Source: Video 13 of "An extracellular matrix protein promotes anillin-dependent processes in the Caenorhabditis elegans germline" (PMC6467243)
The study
The authors film germ cells in the gonads of living, anaesthetised young adult C. elegans hermaphrodites and test what the extracellular matrix protein hemicentin (HIM-4) and the actomyosin scaffold protein anillin (ANI-1) do in germline organisation and cell division.

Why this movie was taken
It is the ani-1(RNAi) condition in a set of cell division movies that also includes control, him-4 mutant and double-depleted germlines. Worms were fed bacteria expressing double-stranded RNA to deplete ANI-1. NMY-2::GFP (green) marks non-muscle myosin II, used to follow the contractile ring and furrow; mCherry::HIS (red) marks histone, so chromosomes and nuclei. Single panel, spinning disk confocal, single central plane according to the methods. The printed clock (min:s) runs from -00:20 to 15:40 over 97 frames, about 10 s apart; time 0 is probably anaphase onset, though the frames do not say so. No scale bar is visible in the two frames seen.

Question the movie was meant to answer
How do chromosome separation and furrow ingression proceed over time in dividing germ cells depleted of ANI-1?

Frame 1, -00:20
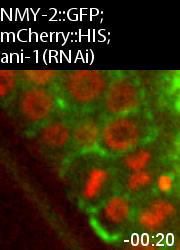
This is the C. elegans germline, probably its distal mitotic zone, where germ cells line the gonad as a syncytium. Each normally opens through an actomyosin-rimmed bridge onto a shared cytoplasmic core, the rachis. When a germ cell divides, the anaphase spindle activates RhoA at the equatorial cortex, and the myosin NMY-2 slides actin filaments to constrict a ring. From work in other cells, anillin (ANI-1) links actin, myosin and septins to the membrane. With ANI-1 depleted, the test is whether chromosomes still separate on time and the furrow still closes and holds.

One germ cell near the gonad edge is in metaphase: its mCherry::HIS chromosomes are packed into a compact bar, so the spindle should run across the bar's short axis, and sister chromatids have not separated. NMY-2 lies in a cortical arc over one side of this cell, but no inward fold is visible, as expected before anaphase. Several neighbours are in interphase, with chromatin surrounding a dark centre, probably the nucleolus. Nearby irregular chromatin masses may be other mitotic cells or abnormal nuclei; one frame cannot distinguish them. Nor can it show whether the bright NMY-2 arc along a neighbour's outer edge results from losing ANI-1.

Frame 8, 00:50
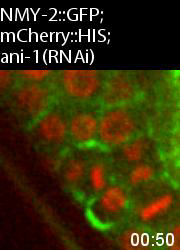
The germ cell near the gonad edge has entered anaphase, so chromosome separation has started despite ANI-1 depletion. Its metaphase bar widens at 00:00, splits by 00:20–00:30, and becomes two clearly spaced chromatid sets by 00:40, with no obvious chromatin bridge. They part across the bar's short axis, confirming the inferred spindle direction. Cohesin cleavage and spindle forces probably drive this; the fainter sister set is probably partly out of plane.

NMY-2 over this cell draws in from a broad arc to a shorter, brighter band, roughly level with the gap between the sister sets. This fits equatorial RhoA recruiting myosin without normal ANI-1 levels, although the neighbouring cortex may contribute. No clear inward fold is visible yet.

Two irregular chromatin masses toward the rachis are probably the sister sets of another cell already in anaphase: their spacing grows by about a quarter from -00:10 to 00:30, then both begin to dim, probably leaving the focal plane. By 00:50 a small NMY-2 focus and a faint rachis-side streak flank the gap between them, like two cut edges of a ring.

In a further neighbour, irregular chromatin tightens into a bar, probably chromosomes aligning at metaphase. The NMY-2 arc around the interphase-like nucleus persists.

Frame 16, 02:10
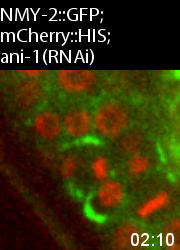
The dividing germ cell finishes most of its visible anaphase movement with ANI-1 depleted: the gap between sister chromatid sets widens until about 01:20–01:30, then stays nearly constant. Both sets remain compact with no evident bridge, so nuclear re-formation is not yet apparent. The plateau probably reflects the end of spindle elongation, although movement out of the plane could hide more.

NMY-2 grows brighter and more compact over the gap between the sets, and patchy NMY-2 on the opposite side becomes more distinct. These may be the two cut edges of one contractile ring, but the first band still bows outward, so myosin has concentrated without a convincing furrow. Whether losing ANI-1 delays ingression needs the control movie.

The nearby metaphase cell keeps its tight bar throughout, so its sisters have not separated. The neighbour's NMY-2 arc becomes shorter and thicker while its nucleus stays rounded, suggesting local cortical contraction unrelated to chromosome separation there.

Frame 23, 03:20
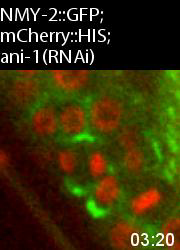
The dividing germ cell is still gathering NMY-2 at its equator without clearly closing. The gain is mostly on the side nearer the gonad edge, where scattered NMY-2 condenses toward one bright focus and its total signal rises about 2.5-fold. The opposite band only shortens a little, stays about as bright, and keeps its outward bow. The two remain about as far apart as at 02:10, to within 2%. Myosin is therefore being compacted along the cortex, probably by contraction around the ring, before the membrane folds inward. In the control movie the two bands of a dividing germ cell draw about 14% closer between 03:00 and 04:00, so this cell may already be lagging, though that is one cell against one. The sister sets keep their spacing and become slightly rounder, probably entering telophase; the fainter set's brightening may be a focus change.

The neighbouring metaphase cell probably begins anaphase: its chromosome bar shortens and thickens, most clearly at 03:10–03:20, resembling the first cell's widening before it split. Tilting could look similar, and no gap is visible yet.

The NMY-2 arc beside the interphase-like nucleus shortens further while that nucleus becomes more oval, perhaps because the contracting cortex deforms it.

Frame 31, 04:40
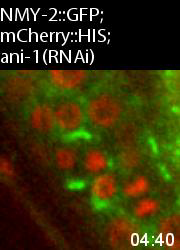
The first dividing germ cell is now in telophase: both sister chromatid sets become rounder and broader, and the brighter one loses intensity, which fits chromatin decondensing and nuclei re-forming. Its equatorial NMY-2 condenses on the outer side from a focus with a diffuse tail into a short, straight bar by about 04:10. Allowing for tissue drift, this bar advances slightly inward while the opposite band hardly moves. This is a first hint of one-sided ingression, with the furrow far from closed as the nuclei re-form.

The second cell has indeed entered anaphase. Its bar widens at 03:30 and splits by 03:50–04:00, but the sets seem connected again around 04:10–04:30 before a clear gap returns. Tilt or focus change could explain this, as could lagging chromatin. No distinct equatorial NMY-2 band accompanies it yet.

Beside the interphase-like nucleus, the NMY-2 patch fades and spreads while the nucleus rounds up, probably as local cortical tension relaxes, though focal drift is possible.

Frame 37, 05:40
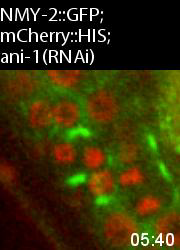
The first germ cell is rebuilding its nuclei while its furrow, still wide open, closes slowly. The fainter sister set now encloses a dark centre and looks like a small interphase nucleus, whereas its partner remains dense, perhaps because of focal level. The two equatorial NMY-2 bands both gain signal and come 6–7% closer in this minute, again mostly because the band nearer the gonad edge advances. The one-sided ingression hinted at by 04:40 is therefore real, with the ring still recruiting myosin as it closes. Nuclear exit from mitosis is nevertheless running ahead: in the control movie the bands have joined by about 05:20, when the daughter nuclei have reached a similar stage. That suggests furrowing, not the nuclear cycle, is late with ANI-1 depleted, though it compares single cells.

The second cell is elongating its anaphase: its sister sets move steadily apart with a clear gap, so the earlier apparent reconnection was not a lasting bridge. An NMY-2 bar near the rachis side becomes more continuous, roughly level with that gap. It could be this cell's equatorial cortex, but its ownership is uncertain.

The NMY-2 patch beside the interphase-like nucleus recondenses by about 05:20, so the fading I read as relaxation was temporary, from pulsed contraction or focal drift.

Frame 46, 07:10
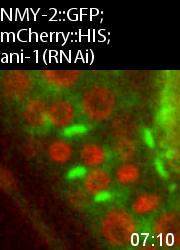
The first germ cell is now ingressing slowly while its nuclei finish re-forming. Its two equatorial NMY-2 bands move closer by about a tenth, mainly because the band nearer the gonad edge advances, whereas the opposite band hardly shifts but loses its outward bow and straightens. Both stay bright and compact, so depleted ANI-1 has not stopped the ring holding myosin and pulling in the cortex, though a wide opening remains. The once-dense sister set becomes rounder and mottled, so both daughters are now decondensing.

The second cell's sister sets separate only slightly further and round up, probably as anaphase ends. The NMY-2 bar on its rachis side shortens and lies parallel to its spindle axis, which fits equatorial cortex, but no matching opposite band is clear.

The NMY-2 patch beside the interphase-like nucleus fades around 06:40 and returns by 07:00. Several nuclei dim with it, favouring focal drift over the pulsed contraction I suggested.

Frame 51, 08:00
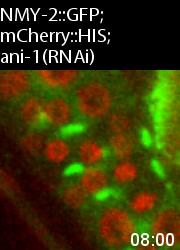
The first germ cell has nearly rebuilt its daughter nuclei while its ring goes on closing at nearly the same slow pace. One nucleus now has peripheral chromatin around a dark centre and the other is mottled. The two NMY-2 bands come about 5% closer in these 50 seconds, well above frame-to-frame jitter, and both stay bright. With ANI-1 depleted the ring therefore keeps both its myosin and its slow constriction after the nuclei have largely re-formed.

The second cell has finished separating its chromatids, which stay dense at constant spacing. Its rachis-side NMY-2 bar thickens and shortens slightly. By 07:50–08:00, the patch beside the interphase-like nucleus has a faint tail reaching toward the gap between the sister sets. This may be the missing outer equatorial band, so part of the NMY-2 I assigned to that neighbour could belong to this division.

Along the probable rachis surface, scattered NMY-2 foci give way to a continuous sheet by 08:00. Cortical myosin may be gathering there, though a more tangential focal view could look the same.

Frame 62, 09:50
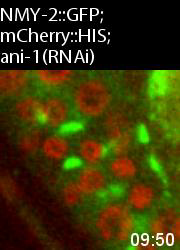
The first germ cell keeps pulling its furrow in after both daughter nuclei have re-formed, each now showing peripheral chromatin around a dark centre. Its NMY-2 bands draw together by roughly a tenth, gradually across the interval. The band nearer the gonad edge again does most of the moving. Both stay bright, so with ANI-1 depleted the ring still generates force, but a wide opening remains.

The second cell is entering telophase: its sister sets stay at similar spacing but become rounder and mottled, probably decondensing. The outer NMY-2 patch fades beside the neighbouring nucleus while its tail strengthens into a focus level with the gap, opposite the rachis-side bar. This strengthens the case for an outer equatorial band.

The small NMY-2 focus beside the first cell's inner daughter nucleus also grows, level with the upper rachis-side bar. These are the two edges that flanked the third cell's separating chromatids, so that ring probably persists too.

The rachis-surface sheet shortens and leaves scattered foci, so it was not a lasting accumulation; local myosin turnover or focal drift could explain this.

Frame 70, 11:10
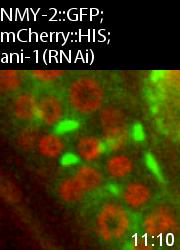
The first germ cell keeps closing its furrow slowly. Its two NMY-2 bands draw about 7% closer, and again the band nearer the gonad edge moves more. The opposite band shortens slightly and both stay bright, consistent with myosin sliding actin with ANI-1 depleted. The uneven advance may leave the opening off-centre, toward the rachis. In fixed C. elegans germlines the furrow also appears to ingress toward the rachis surface (PMC9669650), but this plane cannot show where the opening ends up. The daughter nuclei shift slightly apart, perhaps pushed by the incoming cortex.

The second cell continues telophase, its sister nuclei becoming rounder and more mottled at nearly constant spacing. Its rachis-side NMY-2 loses its trailing foci and consolidates into one smooth bar, while the outer focus becomes smaller but no dimmer as the patch beside it fades. Myosin is probably compacting on both sides, although focal drift could contribute. The bands come only about 1% closer, so ingression here remains unconvincing.

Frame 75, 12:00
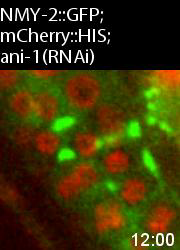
The first germ cell keeps constricting steadily with ANI-1 depleted: its two NMY-2 bands come about 7% closer relative to the drifting tissue, and the band nearer the gonad edge again advances more. Both stay bright and compact while the daughter nuclei hold their spacing, so the cortex, not nuclear movement, is changing. A substantial opening remains more than seven minutes after the nuclei began re-forming.

The second cell's ring is not closing measurably, although it keeps its rachis-side NMY-2 bar and small outer focus; its sister nuclei remain in place.

Next to the second cell, away from the first, two nuclei probably enter prometaphase. One loses its ring of peripheral chromatin and dark centre by 11:40–12:00, collapsing into lobed clumps, while its neighbour becomes smaller and denser. Chromosome condensation and nuclear envelope breakdown would explain this. Since nearby nuclei look unchanged, focal drift is less likely, though not excluded. Mitotic entry therefore appears to continue despite slow furrowing nearby.

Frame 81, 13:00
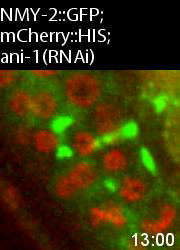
The first germ cell keeps closing its furrow with ANI-1 depleted. Its NMY-2 bands come about 9–10% closer, and the inner band now contributes about as much as the band nearer the gonad edge. The bands also change shape: each extends a blunt point toward the other, with faint NMY-2 between them by 13:00. Control germ cells show the same blunt points at about 05:00, so this looks like the normal late shape of a closing furrow, reached much later. Myosin is probably riding the ingressing membrane tips.

The third cell's edges also meet: the NMY-2 focus beside the first cell's inner daughter nucleus and the upper rachis-side bar are bridged by a beaded tail, continuous by about 12:50. This is probably another closing furrow, although its daughter nuclei are faint and one seems to lie over or under the line.

The two neighbouring cells are indeed in prometaphase. Their chromatin clumps lengthen from about 12:20 into narrower, lobed bars, one of them curved, as individual chromosomes probably gather toward metaphase plates.

The second cell's bands stay almost as far apart, although its outer NMY-2 focus brightens and one daughter nucleus begins to show a dark centre. Nuclear re-formation is therefore outrunning furrowing here too.

On the probable rachis surface, scattered NMY-2 foci collapse into one cluster, perhaps by contraction or a focal shift.

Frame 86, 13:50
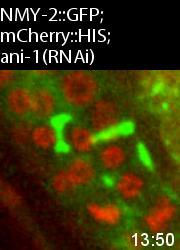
The first germ cell's furrow tips now meet in this plane, more than nine minutes after its nuclei began re-forming. The blunt points on its two NMY-2 bands join, and the faint signal between them rises from about half to over four-fifths of the bands' own brightness, making a continuous column between the daughter nuclei by 13:40–13:50. The column's outer ends also draw about 9% closer. In the control movie the bands join into the same kind of column by about 05:20, so ANI-1 depletion has not blocked this step, which comes roughly eight minutes later in this cell. The opening could still persist above or below the plane.

The third cell's NMY-2, along the boundary beside the second cell, changes from a bulb with a patchy tail to a continuous rod, as expected of a furrow filling in once its edges have met, though focal drift could contribute. The second cell's own bands remain essentially unclosed, so closure differs widely between neighbouring divisions.

The two prometaphase cells compact their chromosomes into thicker bars, approaching metaphase. The rachis-surface cluster breaks back into foci, so the collapse I noted was transient.

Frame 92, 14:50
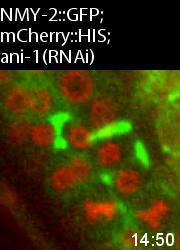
The first germ cell keeps a continuous NMY-2 column between its daughter nuclei for the whole minute, while the column's outer ends draw about 6–7% closer, mostly from the gonad-edge side. Contraction therefore continues slowly after the furrow tips have met. The waisted shape does not by itself mean failure, because the control cell also holds its NMY-2 as an elongated, waisted column to the end of its movie. ANI-1 depletion has not dispersed the myosin, and one plane cannot show whether a small opening remains. The rod at the third cell's division plane also stays continuous.

The second cell's bands stay essentially unclosed, and its daughter nuclei hold their spacing with mottled chromatin, so furrowing still lags behind nuclear re-formation.

The two mitotic neighbours have not reached tidy metaphase plates. One packs its chromosomes into a blocky mass notched on both long sides, while the other goes from a thick bar to a bent, then three-lobed mass. Chromosomes are probably still congressing, or the plates are tilting; neither cell has separated its sisters.

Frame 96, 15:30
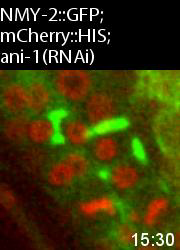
The two mitotic neighbours finish most of their chromosome congression. The blocky mass slims into one slanted bar by about 15:10, while the three-lobed mass draws in its side lobe to become a short, slightly curved bar. Both now resemble metaphase plates seen nearly edge-on, which supports congression over the plate tilting I offered at 14:50. Neither has separated its sisters. A faint chromatin spot persists beside the curved bar and could be an unaligned chromosome or part of an out-of-focus nucleus. Spindle function therefore looks largely intact with ANI-1 depleted.

The first cell, more than 15 minutes into its division, keeps its waisted NMY-2 column between re-formed nuclei. Neither its length nor its waist changes measurably, so in this plane constriction has paused or become too slow to follow. Myosin is being held at the division plane, as it is in the control once the furrow tips have met.

The second cell's two bands keep their separation, so its furrow still has not measurably ingressed over this interval.

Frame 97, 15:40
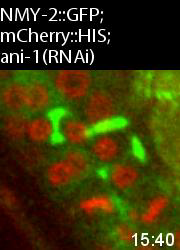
Nothing in the germline visibly changes state in these last ten seconds. The first germ cell keeps its waisted NMY-2 column between re-formed daughter nuclei, and the rod at the third cell's division plane persists. The second cell's rachis-side bar and outer focus stay apart, nearly 12 minutes after its sister chromatids separated. The two mitotic neighbours hold their chromosomes as bars, with no sister separation. They entered prometaphase only about four minutes ago, and germline stem cells normally average under six minutes from nuclear envelope breakdown to anaphase (PMC11706408), so this is not evidence of a checkpoint delay.

With ANI-1 depleted, then, chromosomes separate and nuclei re-form, and myosin gathers and stays at the division plane. The first cell's furrow tips do meet, but about eight minutes later than in the single control cell, and the second cell's bands have closed by only about a tenth since 10:00. Anillin may be needed to couple contraction to the membrane efficiently. Persistent NMY-2 is not itself a sign of failure: germ cells divide incompletely and keep stable actomyosin rings as bridges to the rachis, and the control column persists too.

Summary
C. elegans germ cells divide by pulling sister chromatids apart on a spindle while equatorial NMY-2 slides actin to constrict a ring. Their cytoplasm normally stays open to the rachis. With ANI-1 depleted, the first cell goes from metaphase (-00:20) to split chromatids by 00:20–00:30, and most visible separation ends by about 01:30. NMY-2 gathers in bands on opposite sides, whose spacing holds until about 03:30. The bands then close slowly and without a real stop, by roughly 3–6% of the starting width each minute. The nuclei begin re-forming by 04:40 and are well formed by 09:50. Blunt points reach across the gap at 13:00, and a continuous waisted column lies between the daughter nuclei from 13:50 to the end.

A second cell starts to split its chromatids at about 03:50, with a clear gap by 04:40, and rebuilds its nuclei, but its bands close by only about a tenth between 10:00 and 15:40. A third cell is probably already in anaphase at the start; NMY-2 on either side of its division plane joins by about 12:50 and fills into a rod. Two neighbours enter prometaphase near 12:00 and carry metaphase-like bars by about 15:10.

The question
Chromosome separation is clear: both followed cells separate their sisters without a lasting bridge and re-form nuclei. Furrow ingression is slow. In the first cell the distance between bands falls by about 45% from 04:40 to 13:00, and the tips meet at about 13:30–13:50. In the control movie the same step, with the same blunt points and column, comes at about 05:10–05:30, while the nuclei are re-forming. Depletion therefore delays furrow closure relative to nuclear re-formation in this cell, by roughly eight minutes, without preventing it. The delay may not be specific to ANI-1, since the bands of the him-4 mutant cell join only at about 12:00. In the one-cell embryo, ANI-1 depletion is reported not to slow the ring (PMC12013513), so the germline may differ. The movie cannot show whether an opening remains out of plane or whether the furrow later regresses. One plane, one cell per condition for comparison, no membrane marker and unknown residual ANI-1 limit the reading.

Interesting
First, ingression in the first cell is one-sided: through about 12:00 the band nearer the gonad edge does most of the moving. In the one-cell embryo, anillin is required for such one-sided furrowing (PMC12013513). Here it persists, so residual ANI-1 may suffice, or geometry and the rachis may steer it; in fixed germlines the furrow also appears to ingress toward the rachis (PMC9669650). I am moderately sure of the movement, less of the cause. Membrane-marked z-stacks of control and depleted cells would test it.

Second, the rod between the two followed cells is probably a third furrow. Its two edges flank a pair of chromatid sets whose spacing grows by about a quarter from -00:10 to 00:30, and they join only some 13 minutes later, a second slow closure. Those nuclei then fade, and one overlaps the rod, so ownership is likely but not certain. Three-dimensional tracking with a membrane marker would settle it.

Third, two adjacent cells enter prometaphase almost together near 12:00. Adjacent mitotic cells in the adult germline usually divide asynchronously (PMC9669650), so these may be sisters, or the pairing may be chance. Lineage tracing, a cyclin reporter and spatial statistics across many germlines would test it.

